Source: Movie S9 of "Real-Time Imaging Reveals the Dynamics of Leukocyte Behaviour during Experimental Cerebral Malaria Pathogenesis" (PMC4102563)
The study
The authors use 2-photon intravital microscopy in living, anaesthetised mice to follow leukocytes inside brain blood vessels during Plasmodium berghei ANKA infection, and inject antibodies to identify the cell types.

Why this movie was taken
It belongs to a check of those antibodies in another tissue, the ear skin (dermis) of uninfected Lysozyme-GFP mice. GFP-positive leukocytes are green. Alexa647-conjugated anti-Ly6G (5 µg), shown in red, was injected intravenously one hour before recording; Ly6G is a neutrophil surface marker. White lines outline the vessel. Single x–y plane, one panel. The printed clock runs from 0 to 17.9 s over about 180 distinct frames (0.1 s each), but the paper gives 1 frame per second, so the true timing is unsure. The printed scale bar is 100 µm, but the cells look large against it, so treat it with caution. Identification rests on the caption and file order; no label in the frames names the antibody.

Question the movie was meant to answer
Do GFP-positive leukocytes in dermal vessels carry the injected anti-Ly6G label, and how do they move?

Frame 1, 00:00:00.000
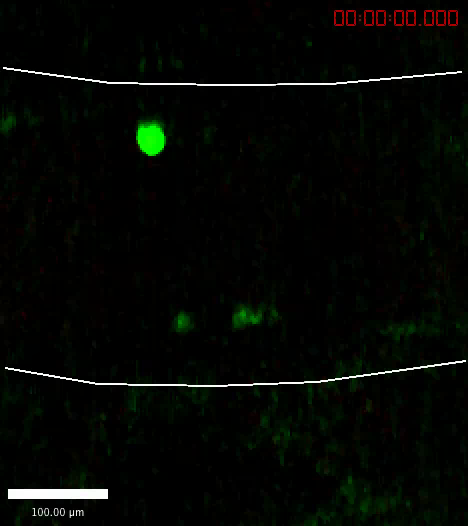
This is a blood vessel in the dermis of an uninfected mouse ear, where blood cells stream past an endothelial lining. The Lysozyme-GFP reporter marks myeloid cells; in other work with these mice neutrophils are the brightest, while monocytes and macrophages are generally dimmer. GFP alone therefore cannot settle identity. Anti-Ly6G, injected an hour earlier, should have reached circulating cells and bound the neutrophils, so a cell carrying both signals would be a labelled neutrophil. In skin venules, leukocytes are known to roll even without infection, because endothelial P-selectin makes brief bonds with PSGL-1 on the leukocyte and slows it below the speed of the blood. The movie can test both labelling and this kind of motion.

At this moment one strongly GFP-positive leukocyte lies inside the vessel, close to one wall. It is compact and rounded, without the spreading or elongation of a crawling cell, but a single frame cannot say whether it is rolling, arrested or flowing freely. It carries no evident anti-Ly6G signal, although its intense GFP could hide a weak one. Fainter GFP patches near the opposite wall are probably cells out of the focal plane or dimmer myeloid cells. Taken literally, the scale bar makes the bright cell nearly 30 µm across, far too large for a neutrophil, so I would not derive speeds from it.

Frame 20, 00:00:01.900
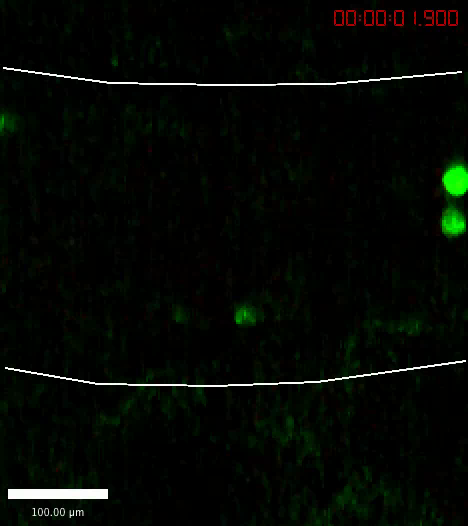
Blood carries leukocytes along this vessel in one shared direction, and at least some are neutrophils with anti-Ly6G on their surface. The bright cell seen at the start moves about two cell diameters downstream in the first clock step and roughly five in the next, so it was neither arrested nor crawling. Several others follow, including compact cells carrying both signals. In two of these, anti-Ly6G lies mostly around the rim and GFP inside, as expected for an antibody on the membrane and a cytosolic reporter, although cell movement or channel misalignment could contribute to the offset.

The two GFP-positive cells now side by side at the downstream edge of view show little anti-Ly6G, but one can be followed back to 1.5 s and was plainly labelled until 1.7 s. It is a neutrophil whose label has dropped from view, probably through focal depth and strong GFP. Its companion stays unidentified.

The followed neutrophil advances three to four cell diameters per step. For 10 µm cells that is about 35 µm/s at one frame per second, near the 57 µm/s reported for rolling neutrophils in the normal mouse ear (PMC7700516), but ten times more by the clock. The dim GFP patches near the opposite wall barely shift, so they are probably adherent or perivascular myeloid cells, or autofluorescent tissue.

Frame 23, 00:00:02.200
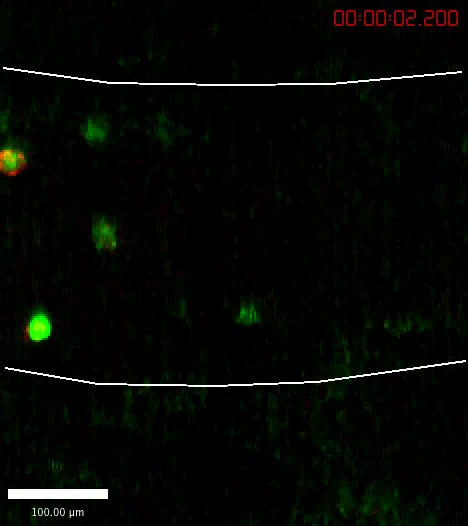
The vessel is delivering leukocytes in irregular bursts, and this burst includes more Ly6G-labelled neutrophils. The pair at the downstream edge leaves within one clock step, and one bright cell then enters upstream. By 2.2 s four cells are in view on the upstream side. One wears anti-Ly6G as a broken rim around its GFP-positive interior, which strengthens the case for surface binding. The brightest shows antibody mainly as a thin crescent on one side, a reminder that strong GFP can mask the label. A dimmer cell has a trace of both signals, probably because it is partly out of focus; the bright cell that entered at 2.1 s has dimmed just as quickly after about two and a half cell diameters, so GFP brightness here also depends on depth.

The cells are spread across the vessel's width, but this does not exclude rolling, since the plane may graze the wall above or below the lumen. Their compact, unstreaked outlines and short steps hint at rolling rather than free flow, but do not prove it. The faint patch near the opposite wall stays put, so it does not move with the blood.

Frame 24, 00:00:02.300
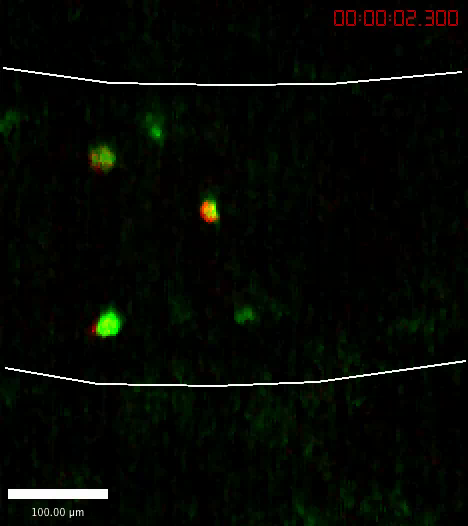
Blood carries the leukocytes of this burst downstream together, and three can be matched with the previous step. The strongly GFP-positive cell near one wall advances about two and a half of its own diameters, while the Ly6G-rimmed neutrophil advances a little over three. The dim mid-vessel cell is probably the one now farther downstream with clear GFP and anti-Ly6G. If so, it has come into focus, and its weak label reflected depth rather than low Ly6G.

It would also be the fastest of the three, at nearly four diameters, consistent with quicker flow away from the walls, though brief selectin tethers could slow the others. Assuming 10 µm cells, these steps give roughly 25–40 µm/s at one frame per second, plausible for rolling, but ten times more by the clock, which would favour largely free flow. Anti-Ly6G sits mainly at the trailing side, from either a channel offset or surface polarity. The nearby faint patch still does not travel.

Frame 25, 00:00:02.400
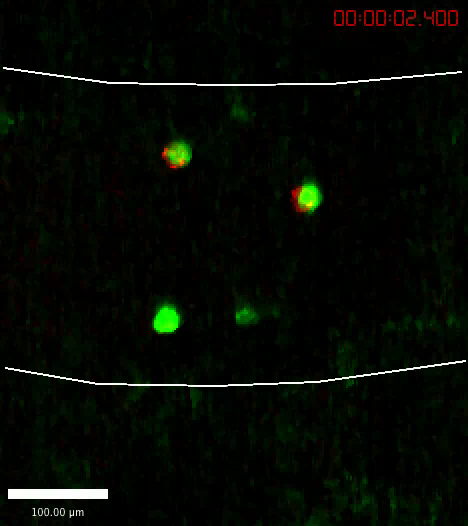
The blood carries the same three leukocytes farther along the vessel, and their order and spacing make these matches firmer than before. The mid-vessel neutrophil again leads, advancing about three and a half cell diameters, against under three for the Ly6G-rimmed cell and about two for the strongly GFP-positive cell nearer the wall. A fainter GFP signal near the opposite wall probably travels too, perhaps an out-of-focus cell, whereas the patch beside the bright cell stays put.

The two slower cells both seem to cover less ground than in the last step. A shared change points to blood flow or uneven frame timing rather than separate selectin tethers, so rolling remains unproven.

Two neutrophils carry anti-Ly6G on the same trailing side. Rotating cells would be expected to shift a fixed patch, so a channel offset now seems likelier than surface polarity. The bright cell's crescent has vanished within one step, so its missing label does not establish that it is Ly6G-negative.

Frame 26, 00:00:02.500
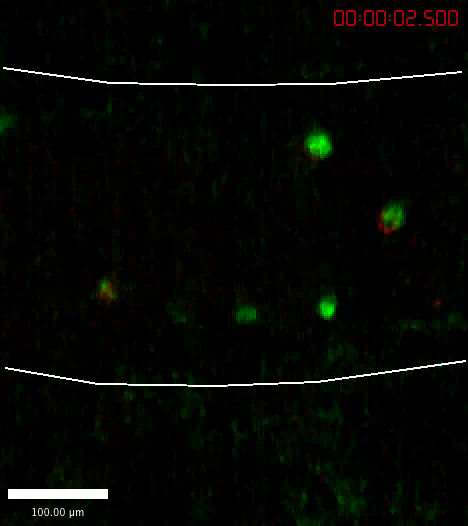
Blood carries the leukocytes farther downstream, but their speeds no longer fall into a simple pattern. By the most economical matches, the Ly6G-rimmed neutrophil advances about five cell diameters, the strongly GFP-positive cell almost six, and the former leader only three. Uneven frame timing or a shared flow change cannot speed up two cells while slowing a third, so my earlier explanation is weakened. The leader may have met the vessel wall above or below the plane and been slowed by a selectin tether, or cells may have exchanged places between frames.

If the first match holds, that neutrophil's anti-Ly6G has faded to a trace, probably as its rim left the focal plane, so weak label again does not mean Ly6G-negative. The leader still shows antibody on its trailing side, in keeping with a channel offset. A dim cell with both signals, probably another neutrophil, arrives upstream. The stationary GFP-positive patch has now outlasted several passing cells, supporting an adherent or perivascular position.

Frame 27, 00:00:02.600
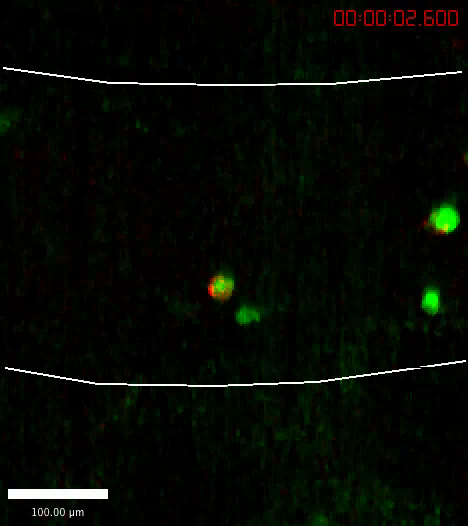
The flow carries the newly arrived leukocyte about four cell diameters downstream, where GFP fills its interior and anti-Ly6G its rim. It is now clearly a labelled neutrophil, and its earlier dimness probably reflected focal depth. It draws nearly level with the stationary GFP-positive patch, which does not move: the clearest sign yet that the patch's cell or tissue is held in place.

Other cells move unequally. The GFP-positive cell on the patch's side advances a similar four to five diameters, again without visible anti-Ly6G. The one nearer the opposite wall has nearly left, if the trace at the edge of view is its trailing side. The former leader, by the nearest match, covers only about two. Slower travel over two steps makes wall contact or brief selectin tethering more plausible, but its GFP is also much brighter, so it may have shifted in depth or be another cell.

Anti-Ly6G again favours the trailing side, supporting a channel offset.

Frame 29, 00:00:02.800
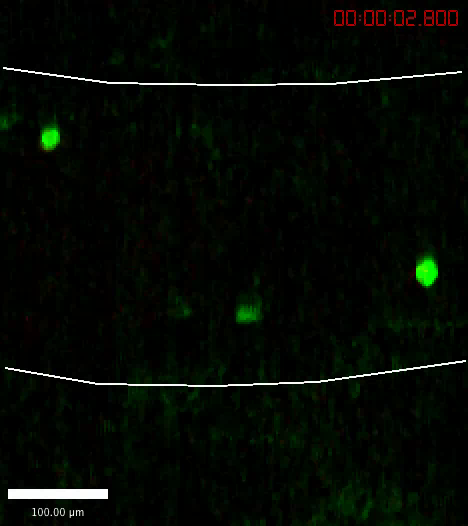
The bloodstream clears the two leading leukocytes from view within one clock step and carries the Ly6G-rimmed neutrophil past the stationary GFP-positive patch toward the same exit. By the most economical match, this neutrophil advances just under three cell diameters, then more than five. Release from a brief selectin tether, pulsing flow, a shift into a faster layer or uneven frame timing could each cause that, and no other moving cell spans both steps for comparison.

Its anti-Ly6G rim first shrinks to a small trailing fragment while its GFP looks dim and mottled, so GFP masking cannot explain that loss; a change in focal depth probably can. Its GFP then brightens, leaving barely a trace of antibody. If it is one cell, a clearly labelled neutrophil can look almost Ly6G-negative two steps later.

A new GFP-positive leukocyte arrives upstream near the opposite wall, without evident anti-Ly6G, so its identity stays open. The stationary patch and a fainter one just upstream of it remain in place, as expected for adherent or perivascular cells, or tissue autofluorescence.

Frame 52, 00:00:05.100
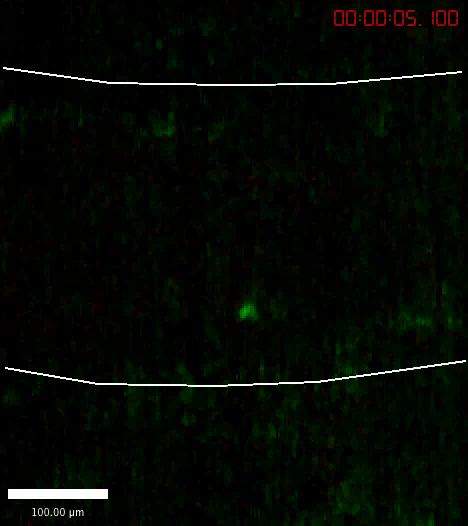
Leukocytes keep entering the vessel in ones and twos until 5.0 s, and then a true lull begins. One neutrophil, with a GFP-filled interior and an anti-Ly6G rim heaviest on the upstream side, passes beside the stationary GFP-positive patch at 3.2 s. It covers only about two cell diameters per step for several steps, then jumps nearly six as its label fades. That pattern would suit selectin rolling followed by release, but a shift into a deeper, faster layer fits as well. The patch shows no evident antibody in that same view, though label is readily detected next to it. It is therefore probably not an accessible, well-labelled neutrophil; a perivascular macrophage, a monocyte or autofluorescent tissue fits better, unless depth hides a weak label.

The strongly GFP-positive leukocytes at almost the same spot near the other wall at 4.3 and 4.7 s are two different neutrophils. Each enters one step earlier with a clear anti-Ly6G rim, brightens in GFP as its label disappears, and moves on downstream, so neither arrests. Two more neutrophils, at 3.7–4.0 and 4.1–4.4 s, lose visible label in the same way. A few cells in the outer lane show little or no antibody.

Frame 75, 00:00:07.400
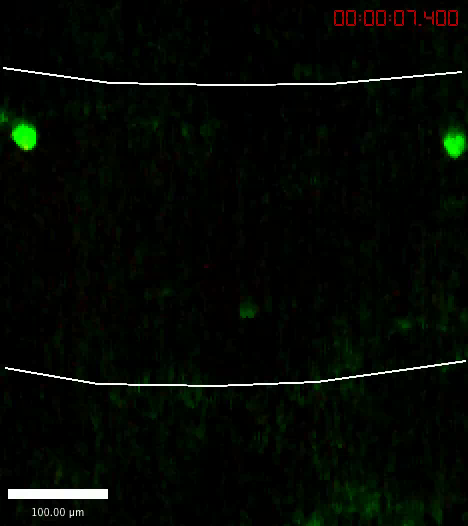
The vessel still delivers leukocytes unevenly: after a lull lasting until about 6.3 s, single cells enter along the wall opposite the stationary patch. The strongly GFP-positive cell at 6.6 s carried clear anti-Ly6G one step earlier, so it is a neutrophil whose label vanished from view over about five cell diameters of travel. A second neutrophil enters at 7.1 s with more antibody than GFP in view, still shows label at 7.2 s, then becomes a bright GFP-positive cell with barely a trace and reaches the downstream edge by 7.4 s. Its steps lengthen from about three cell diameters to nearly eight, leaving no room for firm arrest; release from the wall or passage into a faster layer could explain this.

Both cells lose label at a similar place along the vessel, which points to the focal plane cutting the vessel at a slant rather than to differences in Ly6G. At 7.4 s a separate GFP-positive cell enters upstream with only a small antibody spot, and a dim one at 6.7 s shows none, so their identities are less certain. The stationary patch holds its place but dims rather abruptly after about 7.0 s, more like slight defocus than gradual bleaching.

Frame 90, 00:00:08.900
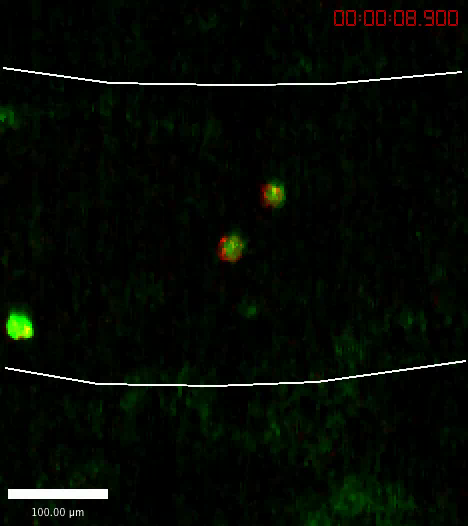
The vessel returns from another lull to a small burst of leukocytes, two of them clear neutrophils. The upstream cell of 7.4 s first crosses the view along the outer lane, advancing more than four cell diameters in each of two steps and then more than seven. It dims at 7.6 s yet is visible again at the downstream edge at 7.7 s, so it drifted through the focal plane. A lull follows until 8.7 s, when two neutrophils enter side by side. At 8.8 s they carry more visible anti-Ly6G than GFP, and by 8.9 s it lies mostly on the upstream side of GFP-positive interiors. A labelled cell with dim GFP is thus probably one whose surface, not its middle, lies in the plane.

A bright third cell at 8.9 s, in a lane nearer the opposite wall, has only a small overlapping spot, toward its downstream side. Channel offset alone may therefore not explain every position. Strong GFP probably masks antibody here, though a monocyte remains possible.

The stationary patch and another at the upstream edge stay put through the lull. The faint patch just upstream of the stationary one does not: as a dim trace it now lies about one cell diameter farther upstream than at the start, so it is probably a motile cell creeping against the flow.

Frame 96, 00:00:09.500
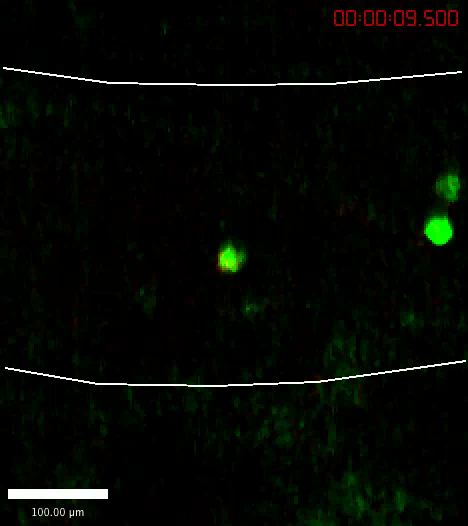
The vessel carries leukocytes at clearly different speeds side by side, and the order of cells is now continuous enough to follow several of them. The cell nearest the outer wall advances about four and a half cell diameters in each of three steps, while a neutrophil that enters at 9.0 s slows from a similar pace to about two and a half. Unequal frame timing cannot explain this. A later cell slows similarly near mid-view, so depth-dependent flow or brief selectin contact with the endothelium is likely. None arrests.

The slowing neutrophil shows a clear anti-Ly6G rim at 9.2 s but almost none from 9.3 s, ending strongly GFP-positive, which better supports the idea that a labelled neutrophil can look Ly6G-negative. Focal depth and GFP masking probably both contribute.

Beside it travels a cell with anti-Ly6G but little GFP. It may be a GFP-low neutrophil, or one whose surface alone lies in the plane; a labelled fragment is also possible.

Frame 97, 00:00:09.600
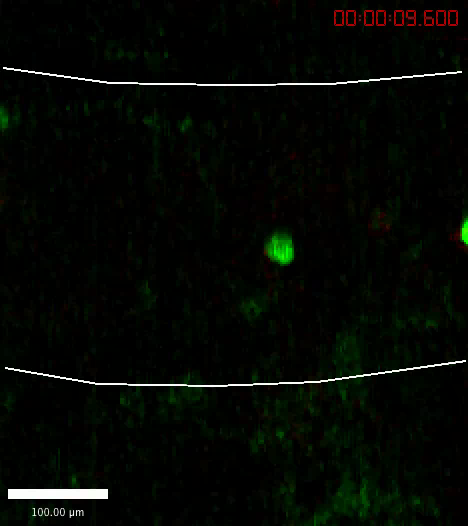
The vessel's leukocytes are moving more slowly over this step, and no cell stops. The mid-vessel GFP-positive cell advances just under two cell diameters. The strongly GFP-positive neutrophil ahead of it moves little more than one as it crosses the edge of view, down from about two and a half. Because both slow together, a lull in blood flow or a shorter frame interval could explain this without selectin tethers. Brief endothelial contact also remains possible, since steps this short would be slow enough for rolling at one frame per second, though less clearly so by the clock.

The mid-vessel cell's overlapping anti-Ly6G shrinks to a trace on its upstream edge, and the departing neutrophil has a similar faint trailing trace, again fitting focal shift, masking and channel offset. A faint, patchy anti-Ly6G signal with little GFP may drift about one diameter downstream, probably a cell mostly out of focus. The stationary patch remains.

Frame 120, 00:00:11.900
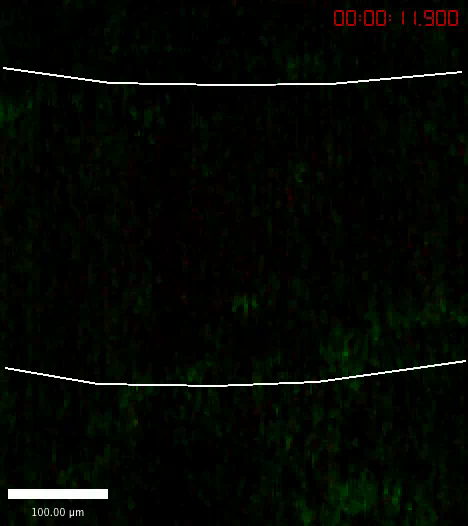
The vessel returns to sparse traffic and ends in another lull, so leukocytes again leave without lasting arrest. The GFP-positive cell of 10.0 s is a new arrival rather than a held one: it enters at 9.8 s, carries clear anti-Ly6G at 9.9 s and has lost it from view by 10.0 s. Its steps shorten from about four cell diameters to two near the exit, which local wall contact or slower flow could cause.

A weak cell with both signals appears upstream at 10.8 s and is a clear neutrophil at 10.9 s. By 11.1 s it has travelled more than ten diameters, over three per step, with GFP first brightening and label fading to a trace on its upstream edge.

Thin slivers, about one cell tall but only a sixth of a cell wide, appear for single frames at 10.1, 10.2, 11.1 and 11.8 s. Most contain GFP; the one at 11.1 s contains anti-Ly6G without evident GFP. They are probably freely flowing leukocytes that crossed the scan line within one or two lines, although debris cannot be excluded. If so, free flow is more than ten times faster than the compact cells, which makes rolling the better reading for those.

The mid-vessel patch remains, with the creeping cell's faint trace upstream of it.

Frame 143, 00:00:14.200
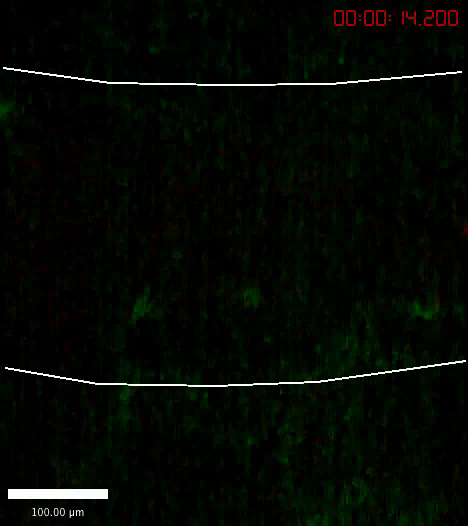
The vessel sends a compact burst of leukocytes between 12.0 and 12.8 s, followed by scattered single cells before emptying again. At 12.3 s two neutrophils carry broken, mainly upstream anti-Ly6G rims around GFP-positive interiors, while a much brighter third cell shows no evident antibody. It shows none in any of its six steps, even where its neighbours are plainly labelled, so it is either heavily masked by GFP or a weakly labelled cell such as a monocyte.

The neutrophil overlying the mid-vessel patch entered at 12.0 s. It covers under one cell diameter between 12.1 and 12.2 s while the bright cell behind it covers nearly three, then resumes at about two. A shared drop in flow cannot explain that; a brief selectin tether can. The doubly labelled cell at 12.7 s is another neutrophil, which entered at 12.4 s in the same lane.

From 13.0 s other cells pass singly. One is labelled until 13.2 s and then bright without label; another is dim at 13.4 s, shows label at 13.5 s and exits by 13.6 s. A clear neutrophil crosses at 14.0 s, and the anti-Ly6G speck at the exit is probably its trailing side. The mid-vessel patch fades further, and the creeping cell upstream of it has nearly stopped.

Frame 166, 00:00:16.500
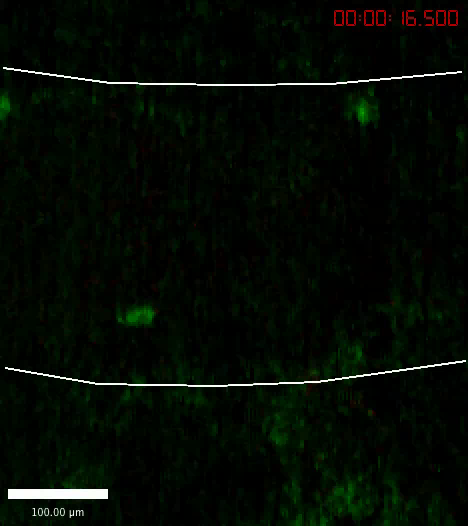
The vessel delivers another mixed burst, with several clear Ly6G-labelled neutrophils in one lane and a very bright GFP-positive leukocyte in another. A cell-sized anti-Ly6G signal with little GFP at 14.6 s advances four to five cell diameters per step and has gained GFP by 14.8 s, so it is a neutrophil first grazed at its surface by the focal plane; it exits by 14.9 s. The weak doubly labelled cell at 15.0 s is the next one along. Neutrophils keep entering this lane one after another, each labelled upstream and then brighter in GFP with little label downstream. The strongly GFP-positive cells near the exit at 15.3, 15.7 and 16.1 s are therefore neutrophils seen late in their passage.

The very bright cell that crosses nearer the held patch from 15.5 to 16.0 s shows no evident antibody at any step, so masking and monocyte identity both remain possible. Another bright cell enters at 16.1 s with small overlapping antibody specks, moves about two to three diameters per step near the outer wall, then jumps nearly six and dims by 16.5 s.

The held patch farther upstream ends brighter and more compact, resembling a cell more than diffuse autofluorescence, while its mid-vessel neighbour fades; a small focal shift could explain both. It is probably the cell that crept upstream from beside that neighbour, now coming into focus.

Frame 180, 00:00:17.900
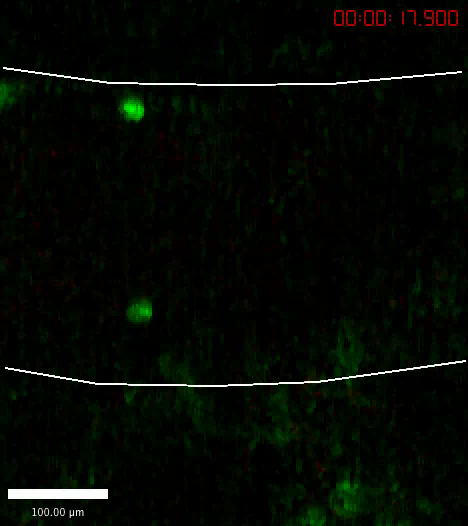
The vessel still carries single leukocytes along the outer wall, while one GFP-positive cell across the lumen holds its place throughout. That cell stays compact and cell-sized for 14 clock steps, changing from elongated to rounder. This supports a held cell over diffuse autofluorescence. It shows no evident anti-Ly6G. Its dim trace runs back without a clear break to the fainter of the two patches at the start, so it is probably not newly arrested but a crawling cell that moved about one and a half diameters upstream and then stopped: an intravascular monocyte or neutrophil, or a perivascular cell.

A very bright leukocyte enters at 17.2 s with an anti-Ly6G crescent on its upstream edge, and is probably a neutrophil. It can be followed in every frame to 17.7 s. It advances about two diameters per step beside the wall, with its label nearly lost by 17.4 s, then accelerates to almost six as it dims. Earlier cells in this lane sped up at the same place, so leaving the wall for faster flow is likelier than a chance pulse. A second, apparently unlabelled cell is bright at 17.8 s and dimmer at 17.9 s.

Overall, some GFP-positive leukocytes clearly carry anti-Ly6G, but missing label does not exclude neutrophils. Most pass without visible arrest at a pace that suits rolling if frames are one second apart.

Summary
This dermal vessel carries leukocytes along a shared axis in irregular bursts separated by lulls. Blood flow supplies the drive; brief selectin bonds with the endothelium, known to cause rolling in uninfected skin, probably slow many cells. Traffic is heaviest at 2.2–2.8, 8.8–9.6, 12.0–12.8 and 14.6–16.3 s, with no distinct compact cell at 5.1–6.3, 7.8–8.6 and just before 12.0 s. Compact cells typically advance about three and a half cell diameters per step, mostly two to six. Cells nearest the outer wall repeatedly take short steps upstream and long ones beyond mid-view, so speed depends partly on place. No travelling cell stays arrested, though one neutrophil nearly pauses at 12.1–12.2 s while the cell behind it does not.

Two GFP-positive patches lie across the lumen. One stays put and fades. The other, as a dim but continuous trace, creeps about one and a half cell diameters upstream and is probably the compact cell held at 16.5–17.9 s.

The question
Yes, many GFP-positive leukocytes carry anti-Ly6G. About two thirds of some 50 cells followed over at least two frames show clear label at least once, often as a rim around a GFP-filled interior (1.0, 2.4, 8.9, 12.3 s). These are neutrophils, if the caption's antibody assignment is right. In the study's companion isotype-control movie of a dermal vessel, only about 1% of GFP-positive sightings carry comparable signal, against about 28% here, which supports specificity, although settings may differ. Label is strongly position-dependent: 20 of 23 well-labelled cells followed to the downstream part had lost visible label there. Missing label near the exit therefore says little about identity, and the unlabelled fraction cannot be fixed. A few very bright cells stay unlabelled throughout (12.1–12.6, 15.5–16.0 s) and could be masked neutrophils or monocytes.

They move downstream, most probably by rolling. Assuming 10 µm cells, the usual step is about 35 µm/s at one frame per second, near the 57 µm/s reported for neutrophils rolling in the normal mouse ear (PMC7700516). Thin one-frame slivers (10.1, 10.2, 11.8 s) are probably free-flowing cells more than ten times faster. The printed clock would make the compact cells ten times faster, so verified timing is still needed.

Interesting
One GFP-positive cell without evident antibody creeps against the flow while its neighbour and surrounding tissue barely shift along the vessel. Its quickest stretch (about 4–9 s) is near 10 µm/min at one frame per second, comparable with the 17 µm/min of patrolling monocytes in dermal vessels, which crawl with or against flow (PMC5742122); by the clock it would be implausibly fast. Confidence in the movement is moderate, because the trace is dim midway; identity and depth are unknown. Z-stacks with an endothelial label, plus CD11b and Ly6C, would help.

Anti-Ly6G lies mostly on the upstream side of moving neutrophils (2.4, 8.9, 12.3 s; about nine in ten measured). Sequential channel capture or misalignment is likeliest, with surface polarity possible; a few downstream spots keep this uncertain. Simultaneous detection, multicolour beads and stationary labelled cells would test it.

Label, GFP brightness and speed all change at similar places in successive cells. A focal plane slanting across the vessel, so that cells pass from wall to stream, could link these; local endothelial adhesiveness is an alternative. Volumetric imaging with plasma tracers, before and after P-selectin blockade, could separate them.

